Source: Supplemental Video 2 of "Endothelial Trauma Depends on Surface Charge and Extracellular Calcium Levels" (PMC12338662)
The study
The authors expose endothelial cells, in culture and in surgically opened mouse arteries, to histones, proteins released into the blood in trauma and sepsis. They film calcium and membrane behaviour and vary ions in the bath, including calcium and gadolinium (Gd3+).

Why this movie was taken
It belongs to the calcium imaging of native endothelium. Mesenteric arteries from adult male wild-type C57BL/6J mice were cut open, pinned flat with the endothelium facing up (en face), and loaded with the calcium indicator Cal-520 (5 µM; brighter when calcium rises). Imaging was by spinning disk confocal. Three tilted panels are labelled, left to right: baseline (grey frame), gadolinium (green frame; Gd3+ 10 µM), Gd3+ and histones (red frame; histones 50 µg/mL). The caption describes a 3D representation of cumulative calcium oscillations laid over a 2D image of the same field with the maximal calcium response to ionomycin. The 2D image is greyscale and the 3D overlay is coloured; the colour scale is not stated. The printed clock runs from 0 to 3 min 32.40 s. No scale bar is visible; the tilted view is a rendering.

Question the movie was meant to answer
How much calcium activity occurs, and where, at baseline, with Gd3+, and with Gd3+ plus histones?

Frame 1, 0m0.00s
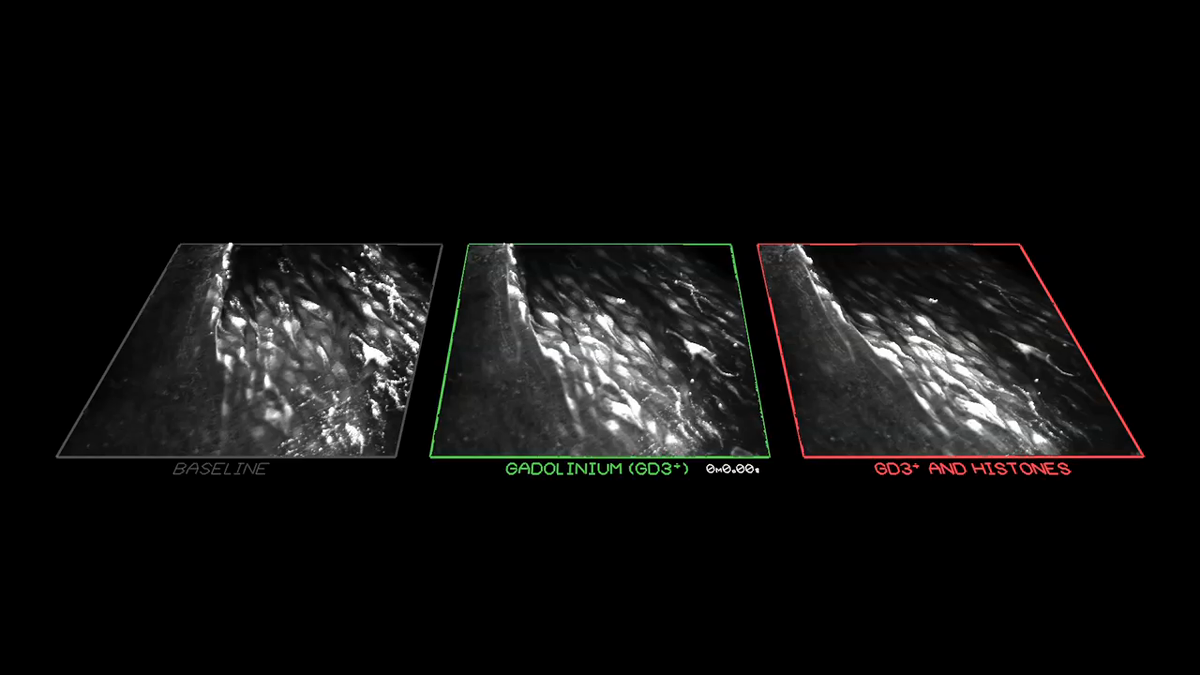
The inner lining of a mouse mesenteric artery lies open here, a single sheet of endothelial cells that normally faces flowing blood. Spindle-shaped cells lie roughly parallel, as expected of endothelium aligned with flow. In resting arteries, other work shows brief, local calcium events in these cells, arising from IP3 receptor release from the endoplasmic reticulum, which continues in calcium-free bath (PMC6891240), and from entry through channels such as TRPV4. These events drive nitric oxide production and potassium-channel hyperpolarization, which relax the underlying muscle.

Histones are strongly cationic and, in other studies, raise endothelial calcium, either by opening channels or by making the membrane leaky. Gd3+ blocks many calcium-permeable cation channels, so the experiment asks whether histones still evoke calcium activity when those routes are obstructed.

At time zero no condition has accumulated any calcium events over its cell map. The bright cells report the maximal Cal-520 response to ionomycin, so they show which cells hold dye and can respond, not which are active now. Responsive cells are concentrated in a band beside a sharp tissue edge, with little signal beyond it. All three maps show the same field: the two Gd3+ maps coincide cell for cell, and the baseline map holds the same cells, including a branched one with long processes that is probably not endothelial, displaced by only a few percent of the field. Each condition can therefore be compared on the same cells.

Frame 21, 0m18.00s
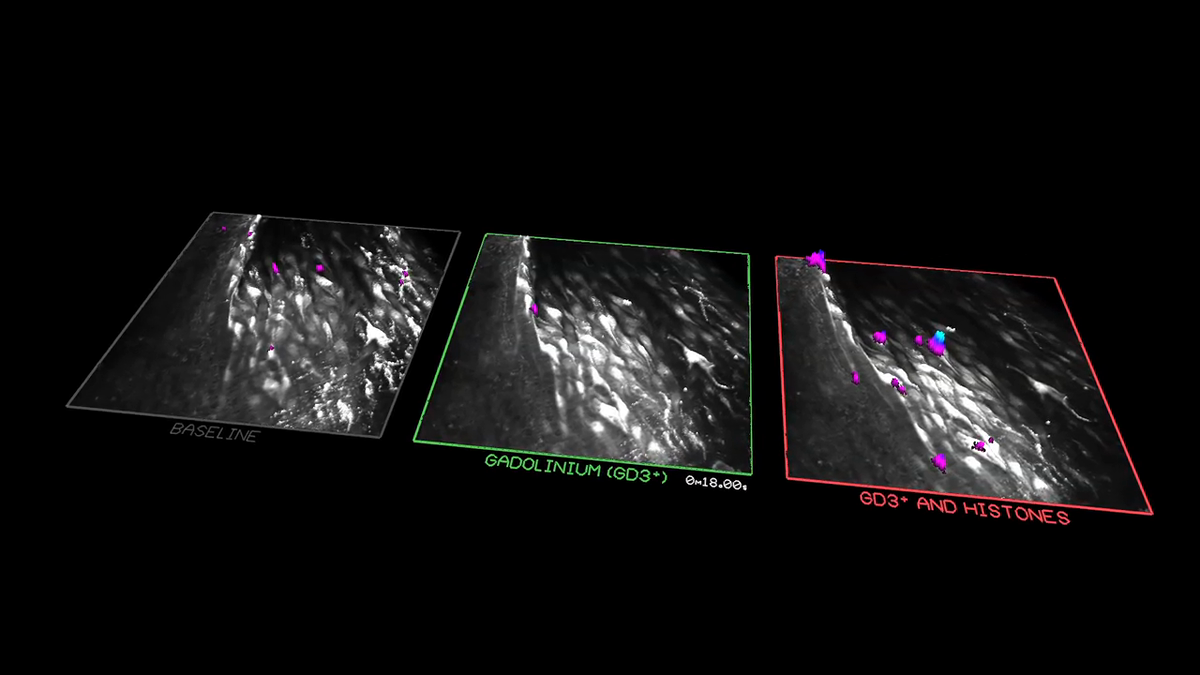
Under Gd3+ plus histones, endothelial cells are already firing calcium events, at separate sites rather than as one tissue-wide rise. The first event registers within 2.7 s in a dim cell at the margin of the responsive band. Its tally climbs until about 6 s and then holds, suggesting a brief burst that ended; because the overlay is cumulative, a persisting mark does not mean calcium stays high. By 18 s roughly ten sites have fired, in the bright band, along the tissue edge and just beyond it, while most ionomycin-responsive cells remain silent.

Baseline cells have produced only a handful of small events, and Gd3+ alone a single one at the edge. That fits Gd3+ reducing spontaneous calcium entry, though counts this low could differ by chance. If histones drive the extra events, they act through a route that 10 µM Gd3+ does not fully block, such as store release, resistant channels or a leaky membrane; a chance run of spontaneous firing would look the same, and these maps cannot separate them.

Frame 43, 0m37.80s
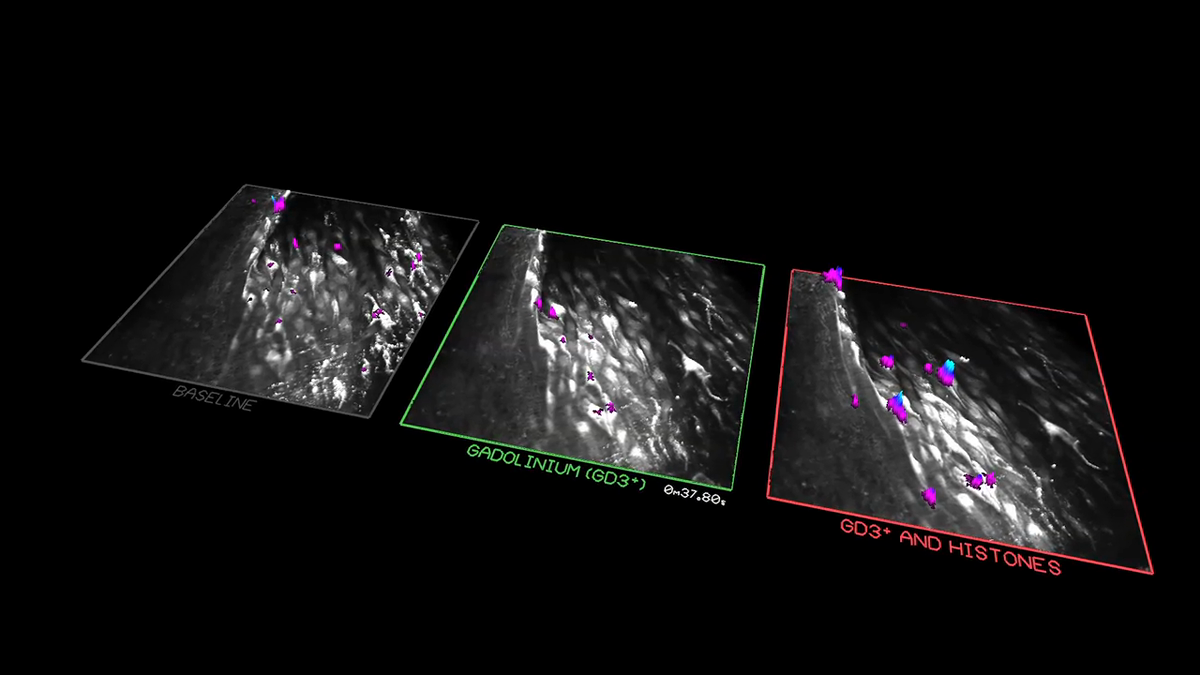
Endothelial cells under Gd3+ plus histones now add calcium activity mostly at sites that had already fired, rather than recruiting many new cells. Two small neighbouring marks beside the tissue edge merge into a much taller one by 21.6 s and then hold, another short burst like the first cell's. A cluster in the bright band enlarges from about 31 s, and only one faint new site appears, far out among dim cells. Repeated or larger release at a few excitable sites would explain this; a uniformly leaky membrane would be expected to engage more of the sheet.

Cells in Gd3+ alone have gone from one site to about half a dozen, mostly small, from about 24 s on. Baseline cells have passed ten, with one edge site growing tall. This weakens my earlier suggestion that Gd3+ nearly silences spontaneous events. Gd3+-insensitive store release through IP3 receptors probably sustains them. So far, the histone condition stands out by accumulated signal per site more than by number of sites.

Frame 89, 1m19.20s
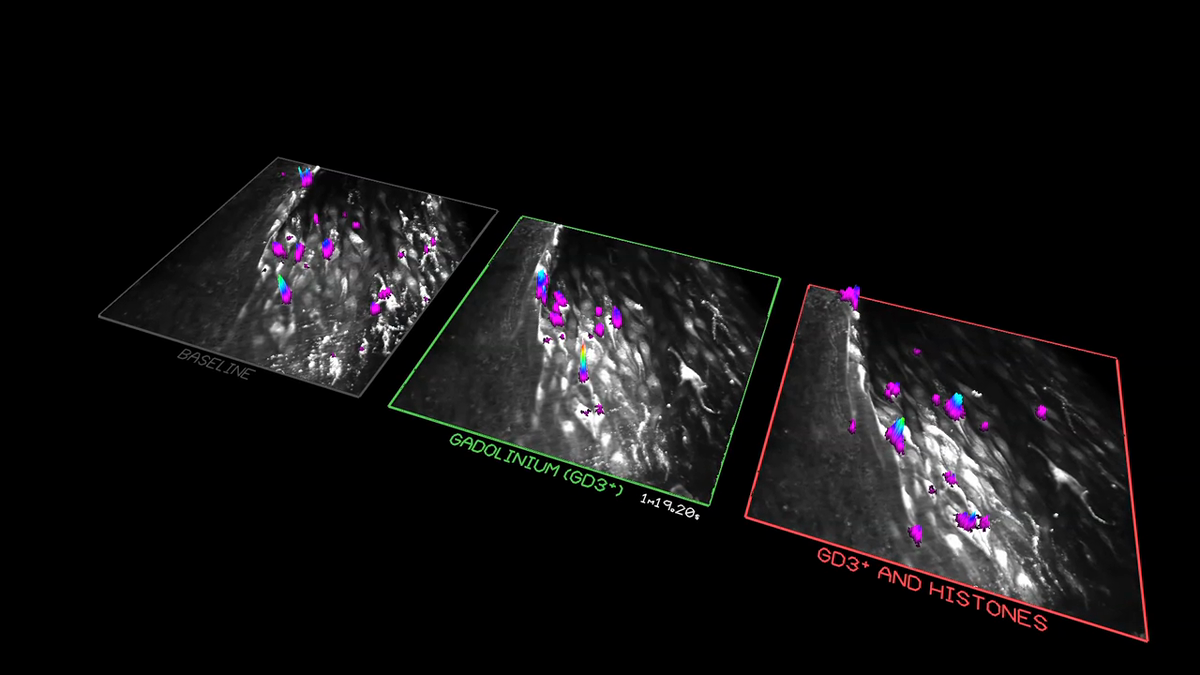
Endothelial cells in Gd3+ alone now fire strongly, so the blocker clearly leaves their calcium release machinery working. They add only small marks until about 1 min 1 s. Then one edge site builds by 1 min 7 s, a cell in the bright band by 1 min 12 s becomes the tallest site on any map, and several nearby cells add calcium by 1 min 19 s. IP3-driven store release probably powers these bursts. Gap-junction coupling could explain the clustering, but so could independent firing. Baseline cells fire too: that same bright-band cell grows tall there by 51 s, and four further cells are newly recruited by 1 min 6 s.

Cells exposed to histones add less now: a few new small sites, including one among dim outer cells, and two modest steps at the edge site, near 42 s and 57 s. By 1 min 19 s the three maps carry similar summed signal, so my earlier claim that this condition stands out by signal per site no longer holds. With Gd3+ present, histones trigger no sheet-wide rise; perhaps Gd3+ blunts their effect, but no histone-only map is shown for comparison.

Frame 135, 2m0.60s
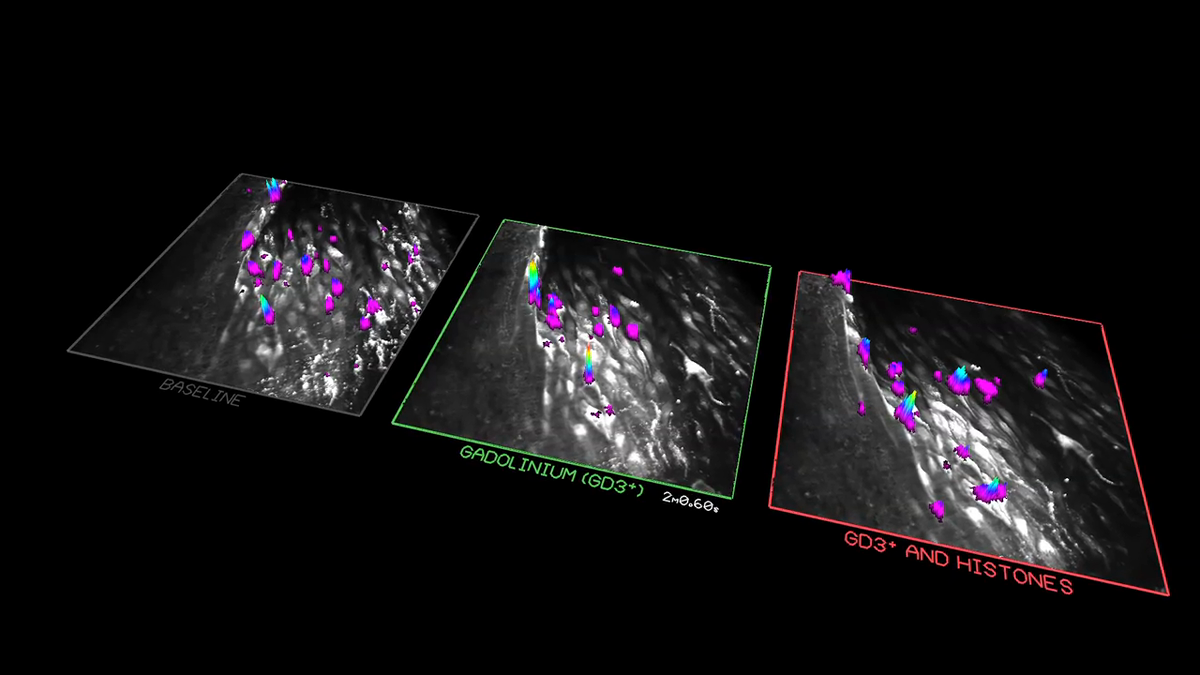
Endothelial cells under Gd3+ plus histones become active again, so the lull I noted was temporary. By 1 min 26 s a small site among the dimmer cells spreads into a broad, low patch and then holds, while a new site appears near the tissue edge. The broad patch suggests a brief wave through much of a cell, perhaps into a neighbour; tall, narrow sites fit repeated or stronger release at one spot. The tall site beside the edge gains by 1 min 33 s, the bright-band cluster builds through 1 min 47 s, and by 2 min an upper edge site fires and a far outer cell adds signal.

Baseline cells recruit as many: about five new sites fire between 1 min 20 s and 1 min 52 s, including a broad, low one at the tissue edge by 1 min 33 s, close in size to the histone patch, so broad events do not need histones. Cells in Gd3+ alone add two sites, and their edge cell surges between 1 min 56 s and 2 min after nearly 50 s of little change. Such intermittent firing fits IP3-driven release with store refilling, and still gives no sign of a sheet-wide histone leak.

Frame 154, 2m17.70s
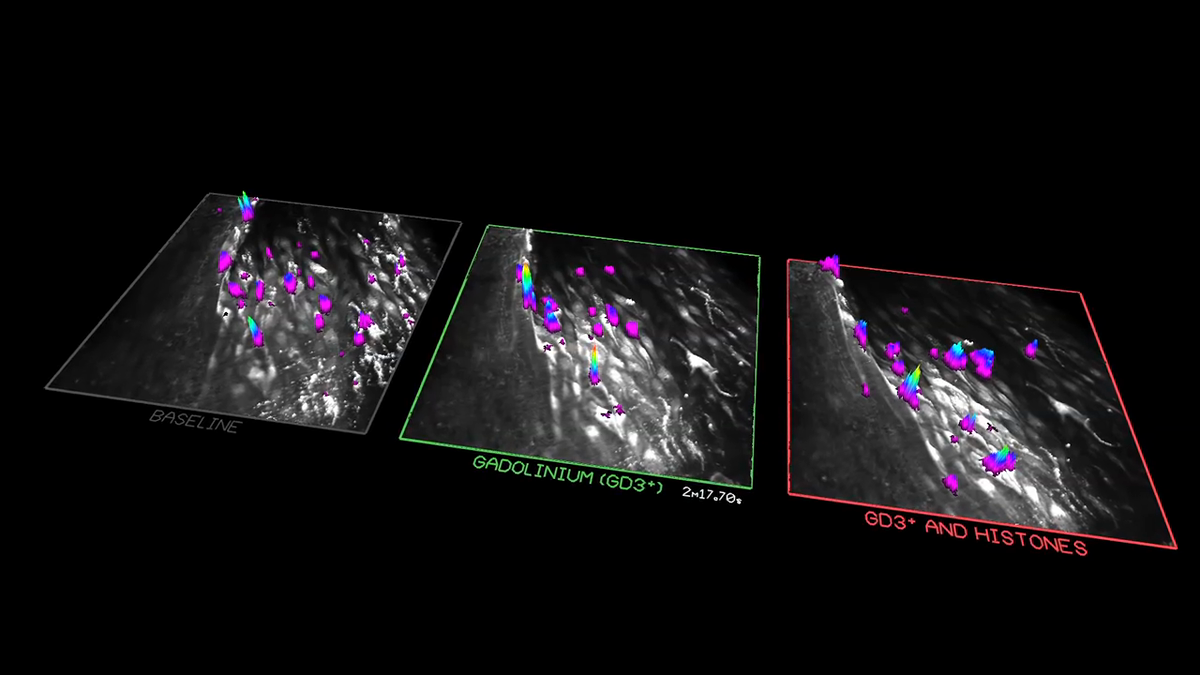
Endothelial cells under Gd3+ plus histones mostly re-fire at sites already used. The broad patch among the dimmer cells, flat since about 1 min 26 s, gains signal over much of its footprint between 2 min 12 s and 2 min 18 s. A second event over nearly the same area suggests that the same cell, or coupled pair, recovered and released again, which fits IP3-driven release and store refilling better than a permanent membrane hole. A small bright-band site grows from about 2 min 3 s, a faint neighbour joins by 2 min 10 s, and the large bright-band cluster builds through 2 min 15 s.

Cells in Gd3+ alone also fire. The upper neighbour of the edge cell starts by 2 min 10 s, some 10 s after that cell's surge, which gap-junction signalling could explain although no travelling wave is visible. A cell in the group beside the edge climbs by 2 min 16 s, and one small site appears among dim cells by 2 min 6 s. Baseline cells change little beyond a modest gain at the upper edge.

I should qualify my argument against a sheet-wide leak: a map counting oscillations could miss a slow, steady calcium rise.

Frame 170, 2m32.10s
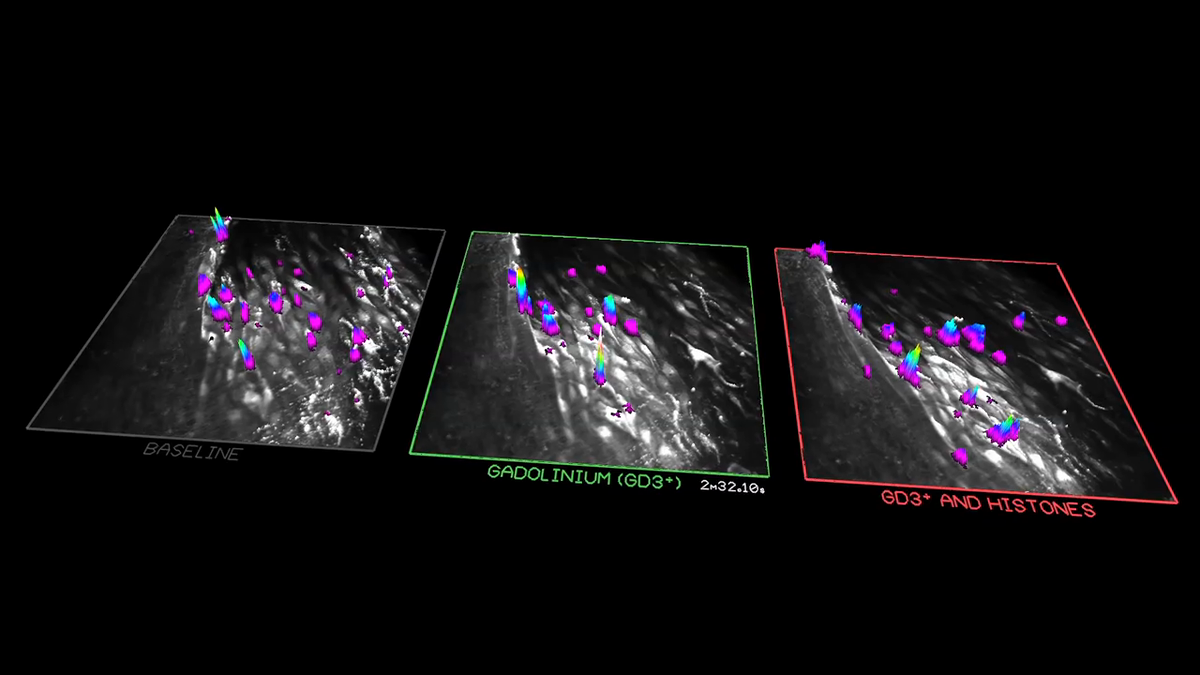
Endothelial cells under Gd3+ plus histones now recruit new sites rather than only re-firing old ones. A far outer cell registers by 2 min 20 s. Another, beside the broad patches, appears faintly at 2 min 22 s, fills out by 2 min 25 s and then holds, as expected of one brief event. It follows the patch's second event by several seconds, so IP3 or calcium passing through gap junctions could have triggered it, but the unconnected outer cell shows that independent firing is just as plausible. Most older sites barely change.

The other two conditions do much the same. In Gd3+ alone, a bright-band cell that was already active jumps by 2 min 25 s, then stops. At baseline, a cell near the edge builds between about 2 min 25 s and 2 min 28 s, and a close neighbour gains by 2 min 32 s. Such sporadic bursts without histones mean that the new histone-condition sites cannot be credited to histones; ordinary spontaneous store release would suffice.

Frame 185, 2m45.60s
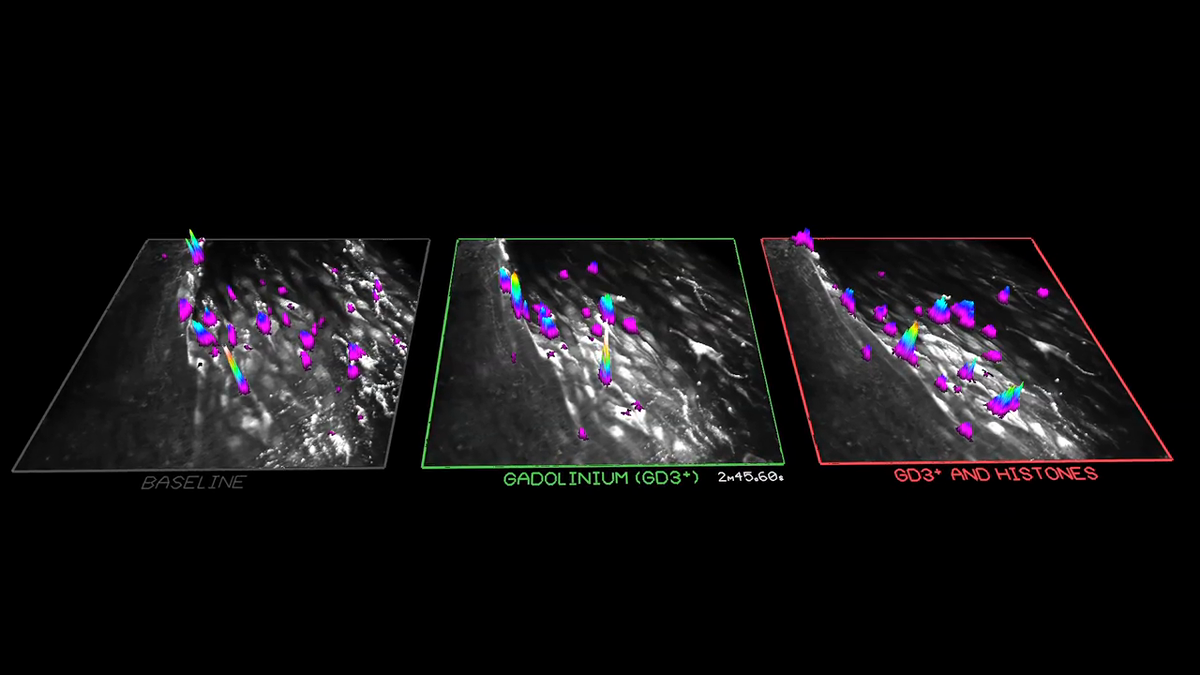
Endothelial cells under Gd3+ plus histones both re-fire an established site and recruit new ones. The tall site beside the tissue edge gains signal by 2 min 41 s, then nearly stops, another short burst from a cell that has fired before. Two bright-band sites, several cells apart, then appear faintly near 2 min 43 s and fill out by 2 min 46 s, while the large bright-band cluster gains modestly. The near-simultaneous start of the two separated sites gives no sign of a wave passing from cell to cell; chance timing or a shared stimulus would fit better.

Baseline cells again match this without histones: the tall site in the bright band climbs between about 2 min 32 s and 2 min 37 s and now rivals the tallest anywhere. In Gd3+ alone, the upper neighbour of the edge cell about doubles its height between 2 min 43 s and 2 min 46 s with no clear surge in the edge cell itself, and small sites appear low in the band by 2 min 38 s and beyond the edge. Repeated IP3-driven release with store refilling probably still underlies all three maps.

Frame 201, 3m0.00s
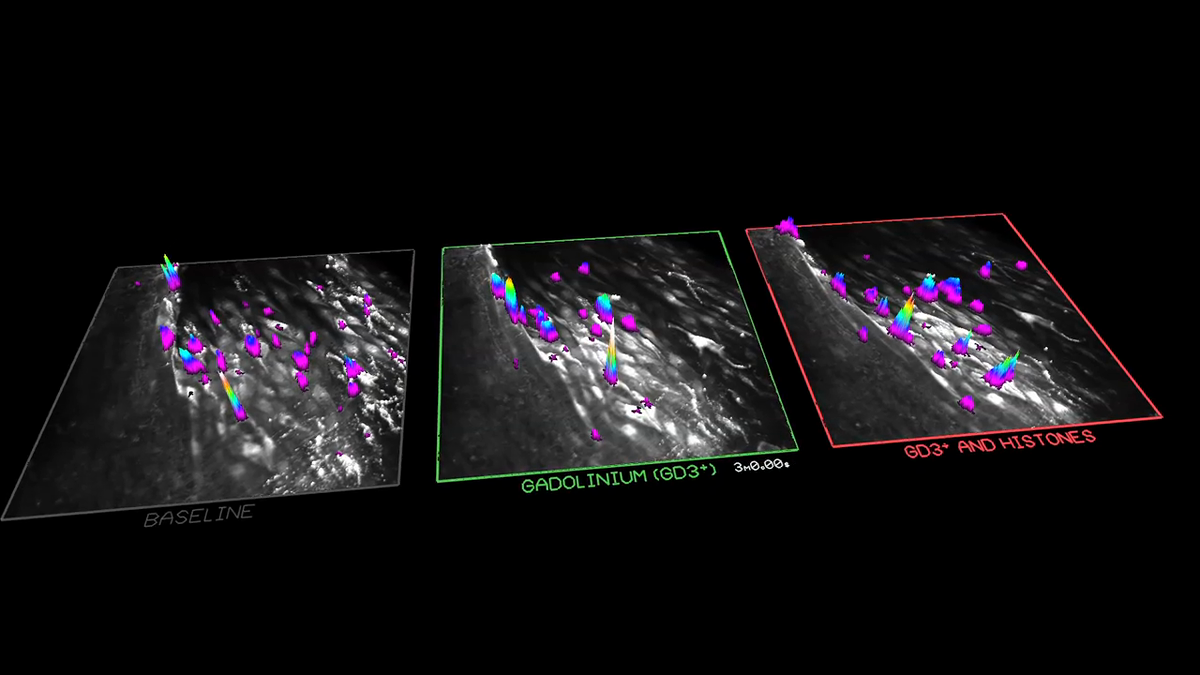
Endothelial cells beside the tissue edge under Gd3+ plus histones fire again within a few seconds of one another, while the rest of the sheet adds little. A small established site gains signal between about 2 min 50 s and 2 min 53 s. The tall site next to it then climbs between about 2 min 53 s and 2 min 57 s, and a faint new site appears on its bright-band side by 2 min 55 s.

This order would fit IP3 or calcium passing through gap junctions, but the map shows no continuous spread, so independent firing remains possible. The tall site last gained by 2 min 41 s, so its stores probably recover enough for another release within about 15 s.

At baseline the branched cell with long processes adds calcium in two steps, near 2 min 53 s and 3 min, so whatever its type it too fires repeatedly. Cells in Gd3+ alone add no clear event; apparent height changes there follow the turning view. One quiet interval is too short to credit the difference to histones, because both conditions have paused and resumed before.

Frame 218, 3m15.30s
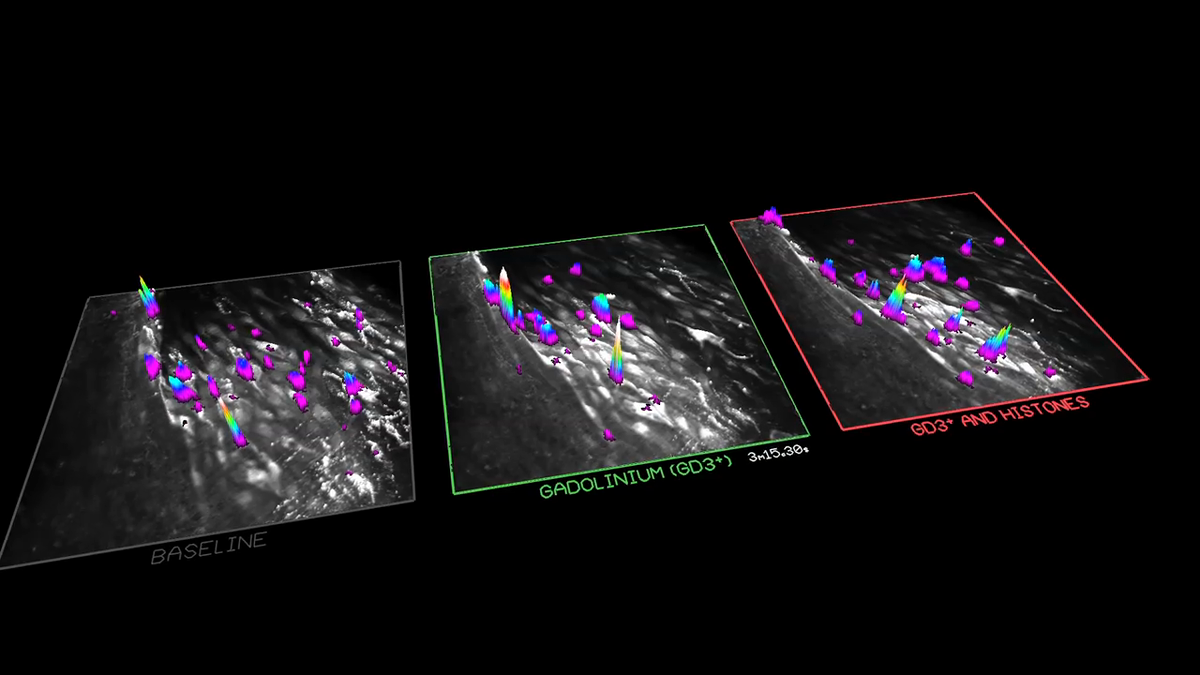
Endothelial cells in Gd3+ alone end their pause: the established edge cell fires strongly again, holding steady until about 3 min 7 s, gaining by 3 min 10 s and reaching its full height by 3 min 13 s. It now rivals the tallest sites on any map. Its last clear surge ended near 2 min, so this cell stayed mostly quiet for over a minute and then released calcium within a few seconds. That pattern fits IP3-driven release after stores refill, with a longer and irregular gap than the roughly 15 s seen at the histone edge site. Its neighbours add little, so nothing here suggests spread through gap junctions.

Under Gd3+ plus histones, the large bright-band cluster builds between about 3 min 8 s and 3 min 15 s, two small sites appear low in the bright band by 3 min 7 s, and the tall edge site stays flat. At baseline, the upper edge site gains modestly. Sites in all three conditions thus fire in turn with irregular gaps, which fits spontaneous release and gives no pattern peculiar to histones.

